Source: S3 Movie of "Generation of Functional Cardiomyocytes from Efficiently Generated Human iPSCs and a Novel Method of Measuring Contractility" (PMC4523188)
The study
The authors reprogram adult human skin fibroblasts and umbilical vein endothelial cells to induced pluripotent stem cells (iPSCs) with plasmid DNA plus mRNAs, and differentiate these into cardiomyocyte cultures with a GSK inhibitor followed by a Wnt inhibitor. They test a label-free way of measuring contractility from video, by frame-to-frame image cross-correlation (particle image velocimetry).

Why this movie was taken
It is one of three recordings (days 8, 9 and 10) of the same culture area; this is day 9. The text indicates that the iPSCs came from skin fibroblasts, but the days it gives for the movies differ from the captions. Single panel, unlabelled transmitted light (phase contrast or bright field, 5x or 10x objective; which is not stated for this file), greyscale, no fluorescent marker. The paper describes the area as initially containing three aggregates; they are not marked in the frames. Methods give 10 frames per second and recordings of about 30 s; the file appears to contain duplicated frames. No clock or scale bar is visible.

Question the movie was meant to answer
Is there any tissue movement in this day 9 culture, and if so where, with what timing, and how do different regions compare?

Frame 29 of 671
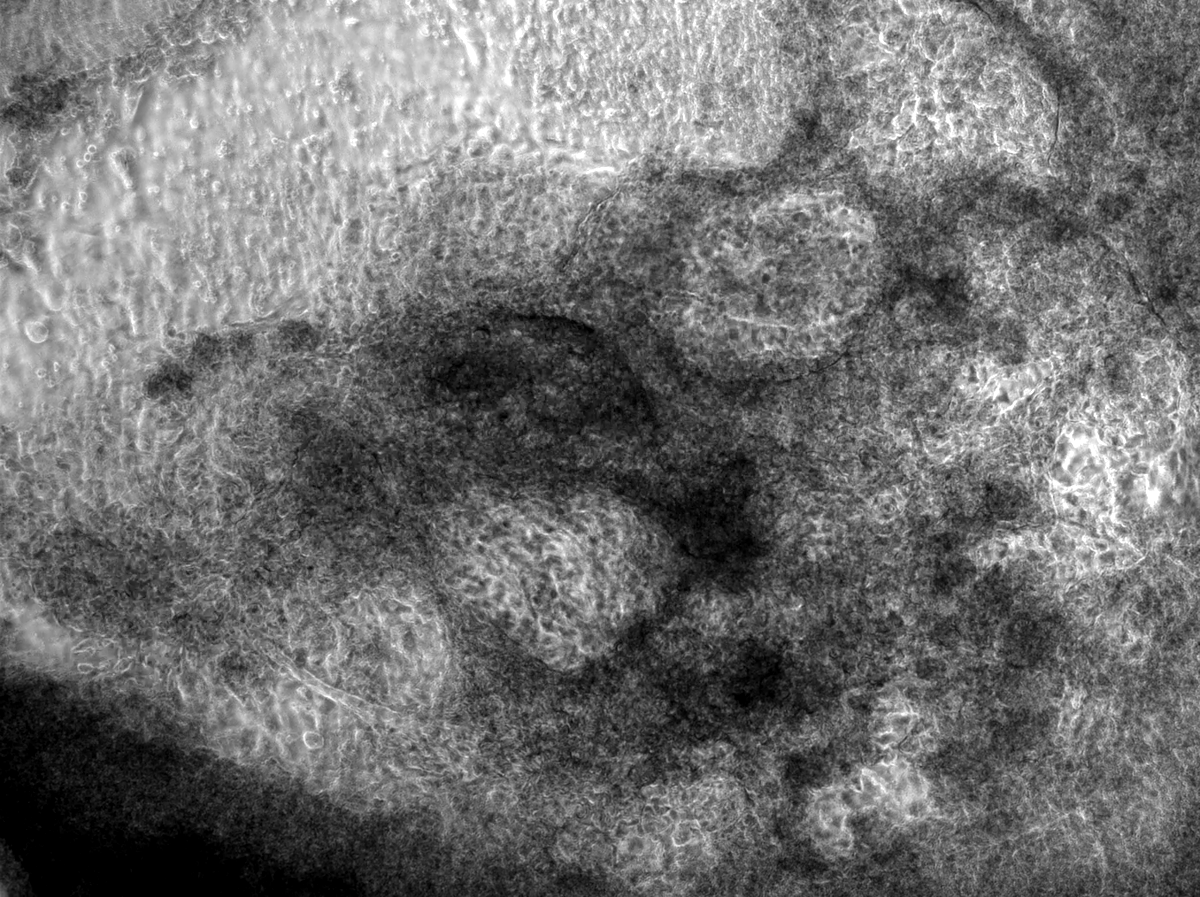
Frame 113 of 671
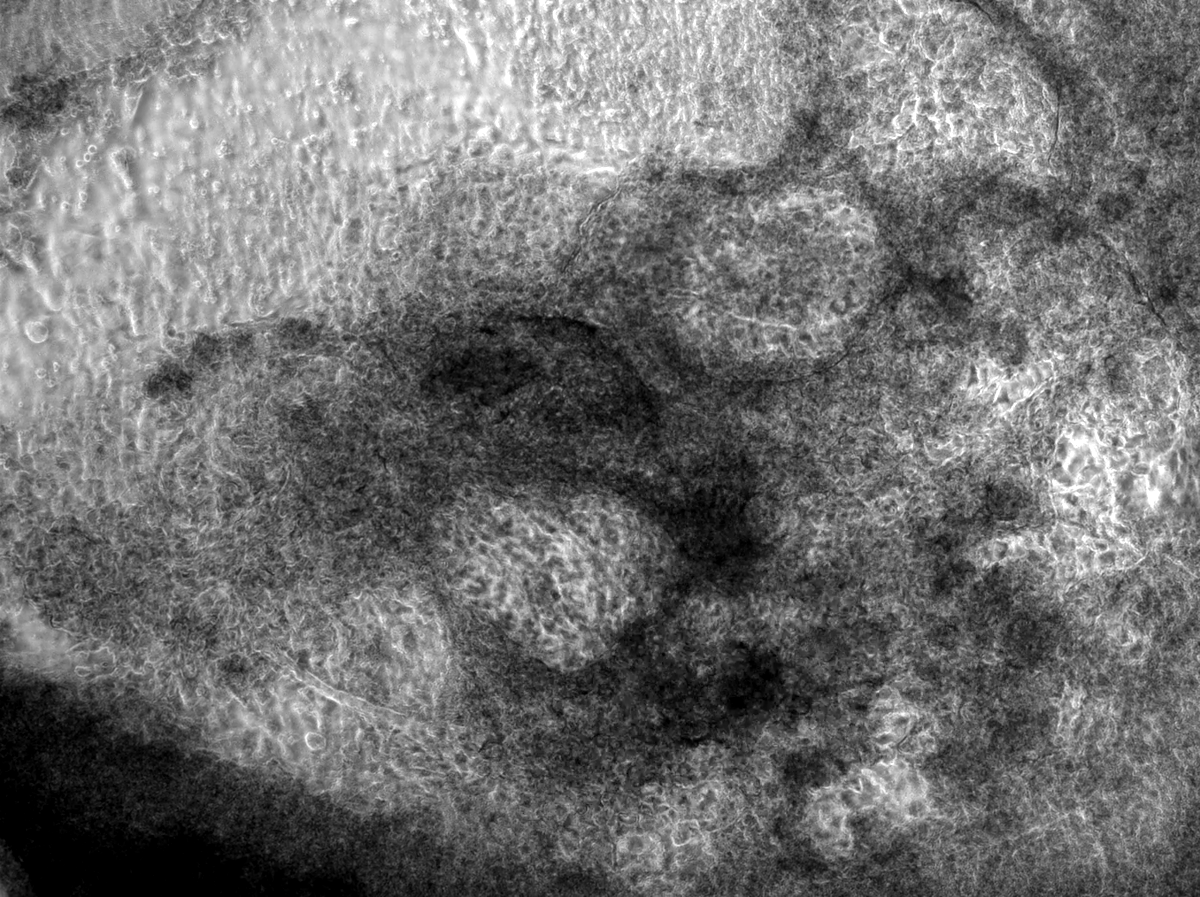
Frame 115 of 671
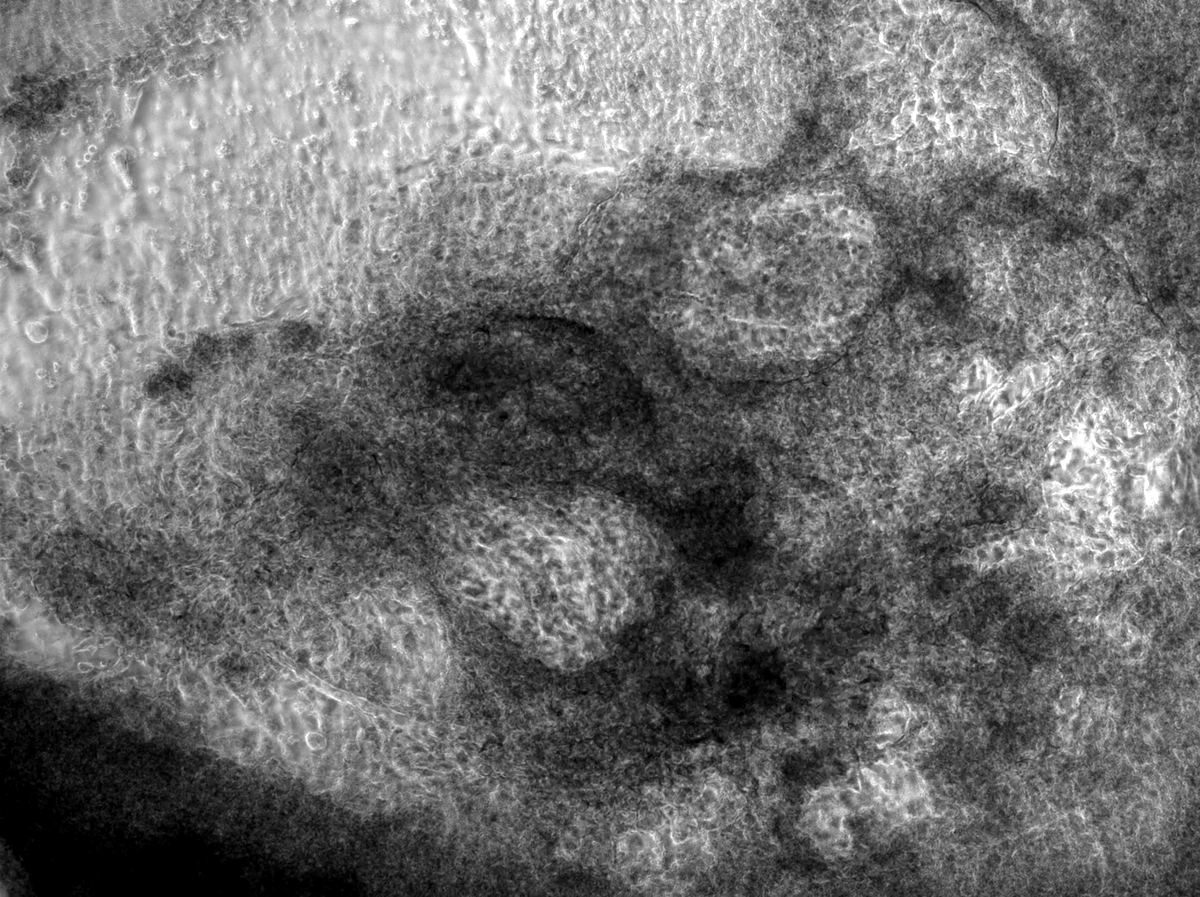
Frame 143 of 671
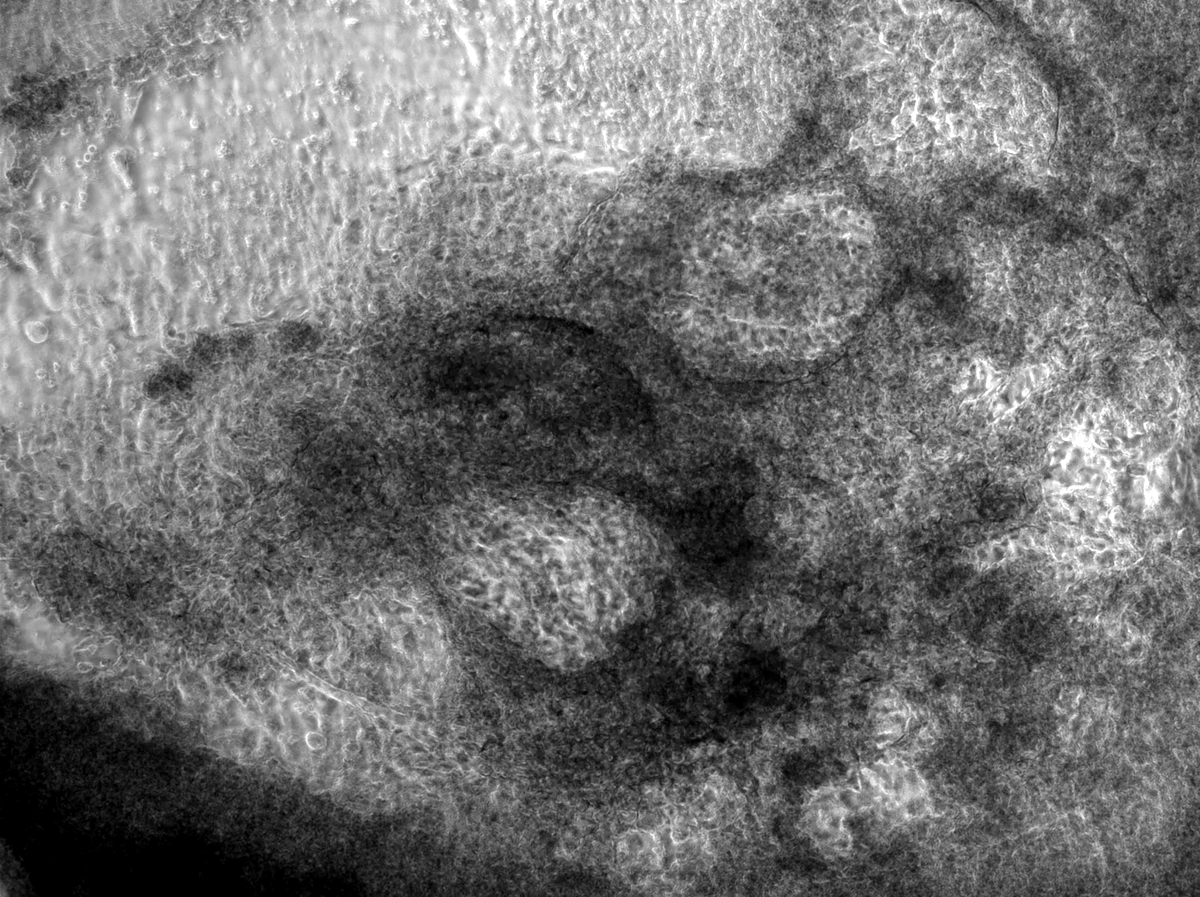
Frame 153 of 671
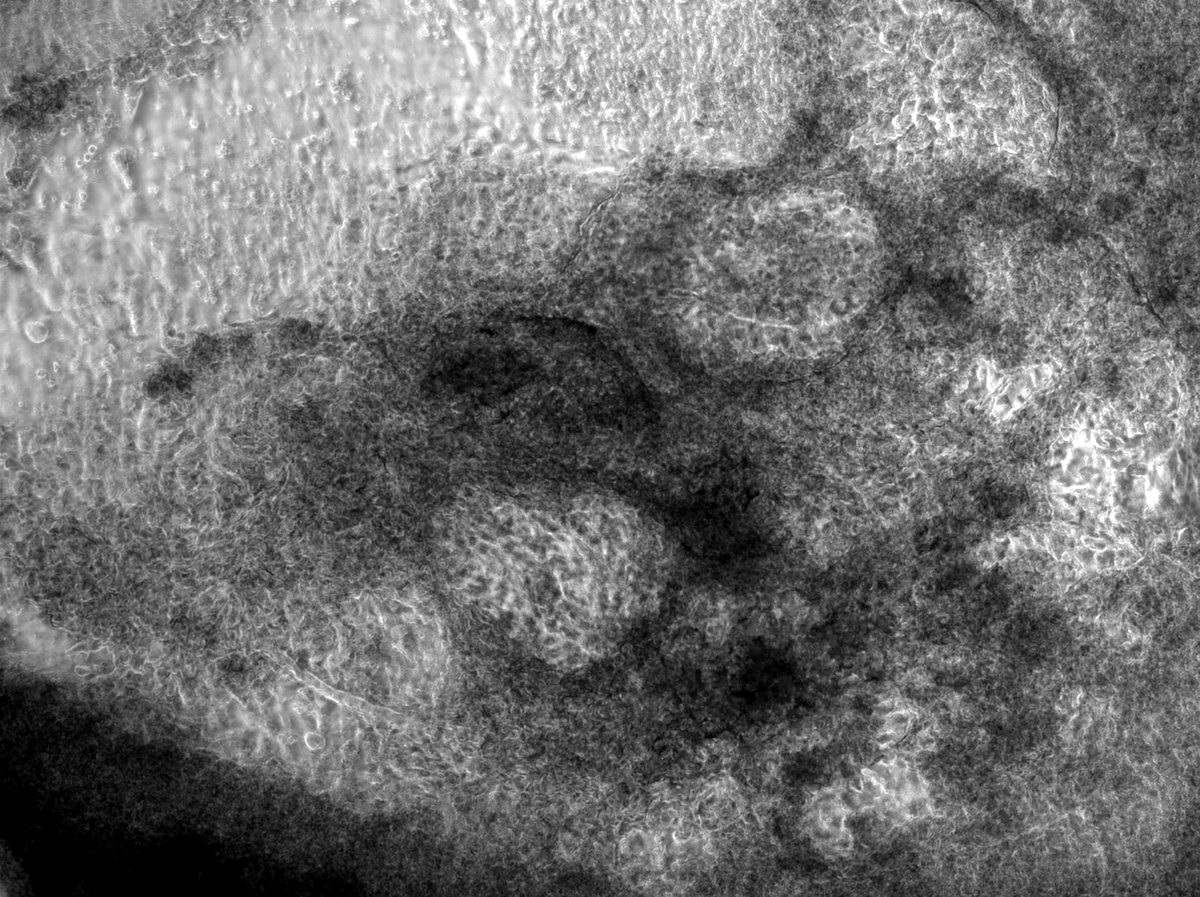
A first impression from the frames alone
Coupling is direction-dependent, and its slow direction does not follow simple recovery. Seen: clump-first beats reach the flank about 2 frames later, whereas flank-first beats (29, 169, 195, 265, 389) are followed by the clump after about 4, 4, 6, 10 and 6 frames. For the four whose previous clump beat was filmed, the clump had gone about 28, 22, 34 and 40 frames since its last contraction, so the longest delay came after a long rest. Established: conduction delay from incomplete recovery normally shrinks with longer rest. Inference: residual refractoriness alone does not explain the delays. A source-load mismatch at a narrow junction, block that worsens with slow diastolic depolarisation, independent firing, or triggering by mechanical stretch would fit better. The events are few and sampling is about 2 frames.

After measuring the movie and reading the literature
Two linked heart-cell patches with unequal lag
In one day 9 dish of human stem-cell heart muscle the left patch follows the lower patch almost at once, but on the five beats where the left patch goes first the lower patch contracts much later, and in three of those five the left patch then contracts again, so the lag may not be a simple travel time.

The tests that would decide the mechanism, pacing, voltage imaging or a contraction blocker, cannot be run on these movies, and the one statistical test for flank-to-lower triggering on day 9 is negative (p=0.89), though biased by the lower mass leading most beats. Cause is therefore untested.

What is seen is clear. In this day 9 culture the left flank and the lower-right mass beat as two units. When the lower mass starts, the flank follows within 2.0 frames in 21 of 21 flank beats, mean 1.35. When the flank starts, the lower mass follows 3.7-9.8 frames later in 5 of 5. The first reader's timings are right.

Pairing every beat changes the meaning. The flank beats 27 times and the lower mass 24. In three of five flank-first events the flank fires again 1.2-2.0 frames after the late lower beat. One lower beat was on its own schedule (interval 29.3), one slightly late (31.8), two overdue (43.7 and 45.0), and one had no filmed predecessor. Lag against rest rests on four points with no trend.

Inside the lower mass the order of contraction is the same whichever side leads (r=0.96; 5 and 18 beats). That suits a local pacemaker, but an entry point beside it would look alike, and the area for this comparison was narrowed after a first map failed.

On day 8 the flank leads 16 beats with lags of 2.1-8.0 frames, and 7 of 31 flank beats get no lower response. Lower beats follow flank beats more than chance (19 of 20 within 10 frames, p=0.004). Lag does not shorten with rest (rho +0.32, p=0.24, n=15), and misses follow both short (15.0, 16.2) and long (37.0, 65.8) rests. This argues against simple recovery, without excluding it. Against a fixed asymmetry, day 8 flank beats follow the lower mass by 3.3 frames on average (n=5), four of them second beats. On day 10 the regions are nearly simultaneous.

I favour two weakly and unequally coupled pacemakers, at about even odds. Conduction delay at a mismatch remains the main rival; the lags are far longer than the milliseconds discussed for such junctions.

Fig 7D4 plots these traces, second beats included, and the text says early nodes are asynchronous and soon synchronise; direction, lag and missed beats are not analysed in the passages found. Phase resetting and one-way delay are known, so only the instance is new. All data are one culture; frame timing is uncertain twofold.

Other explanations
1. Slow direction-dependent conduction at a source-load mismatch, with return beats; about 0.25. For: unequal directions, missed beats, second flank beats, 19 of 20 locking on day 8. Against: lags of 0.3-0.9 s (or half) against a critical local delay of about 2 ms in the opened review; no narrow strand identified.

2. Residual refractoriness of the lower mass; about 0.05. Against: on day 8 lag does not fall with rest (rho +0.32, p=0.24, n=15) and misses follow rests of 37.0 and 65.8 frames. For: two of the four misses with known rest follow short rests, 15.0 and 16.2. The absence of a trend is not proof of no effect; rests were not paced.

3. Block from slow diastolic depolarisation; about 0.07. For: misses after long rest. Against: misses after 15-16 frames, and capture after 89.8 frames.

4. Mechanical triggering; about 0.08. The flank tugs the lower mass, but at frames 271-273 the tug had fallen to 0.05-0.06 before the jump at 275. Not excluded.

5. Artefact of tracking, threshold or repeated frames; about 0.03. Two thresholds agree; no two successive kept frames are identical.

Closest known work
Nearest, opened: PMC12900431: phase resetting of human iPSC-cardiomyocyte spheroids and a modulated-parasystole model with conduction delay into and out of the focus. Same: a spontaneous focus shifted by an outside source. Differs: the partner is light-driven and non-beating.
PMC4201087 (opened): review of one-way delay and block where a strand meets a bulk of heart cells. Same: easy one way, delayed or blocked the other. Differs: designed geometry, voltage mapping, millisecond delays.
PMC6610482 (opened): iPSC atrial-like cells with an isthmus; delay, 2:1 and unidirectional block under fast pacing. Differs: here the rhythm is slow and spontaneous.
PMC8178324 (abstract opening only): synchronised intervals in cardiomyocyte clusters.
Left as new: only the instance, i.e. unequal lags and second flank beats between two spontaneous patches in one joining iPSC culture, by movement alone.

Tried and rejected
Against my reading: on day 8 the flank follows the lower mass by 3.3 frames on average (n=5, 1.3-5.3), so lower-to-flank is not always prompt; four of the five are second flank beats, leaving one ordinary case (1.3). Flank-first lags that day average about 5.0 (n=16), so the contrast is weak. Day 9 clustering test p=0.89. One 95-of-98 ordering has three contrary pairs. All from a check.

Rejected methods: frame-difference clustering and NMF mixed contraction with relaxation; block matching did not finish; the bottom-band region gave relaxation times; the first onset map mixed upper and lower tissue and gave r of -0.02 to 0.22 for flank-first beats. The map was then restricted to the lower mass (r 0.73-0.94); this restriction was chosen after seeing the first result. On day 8 the same comparison has only one lower-first beat (r=0.82). Two guessed paper ids were not available.

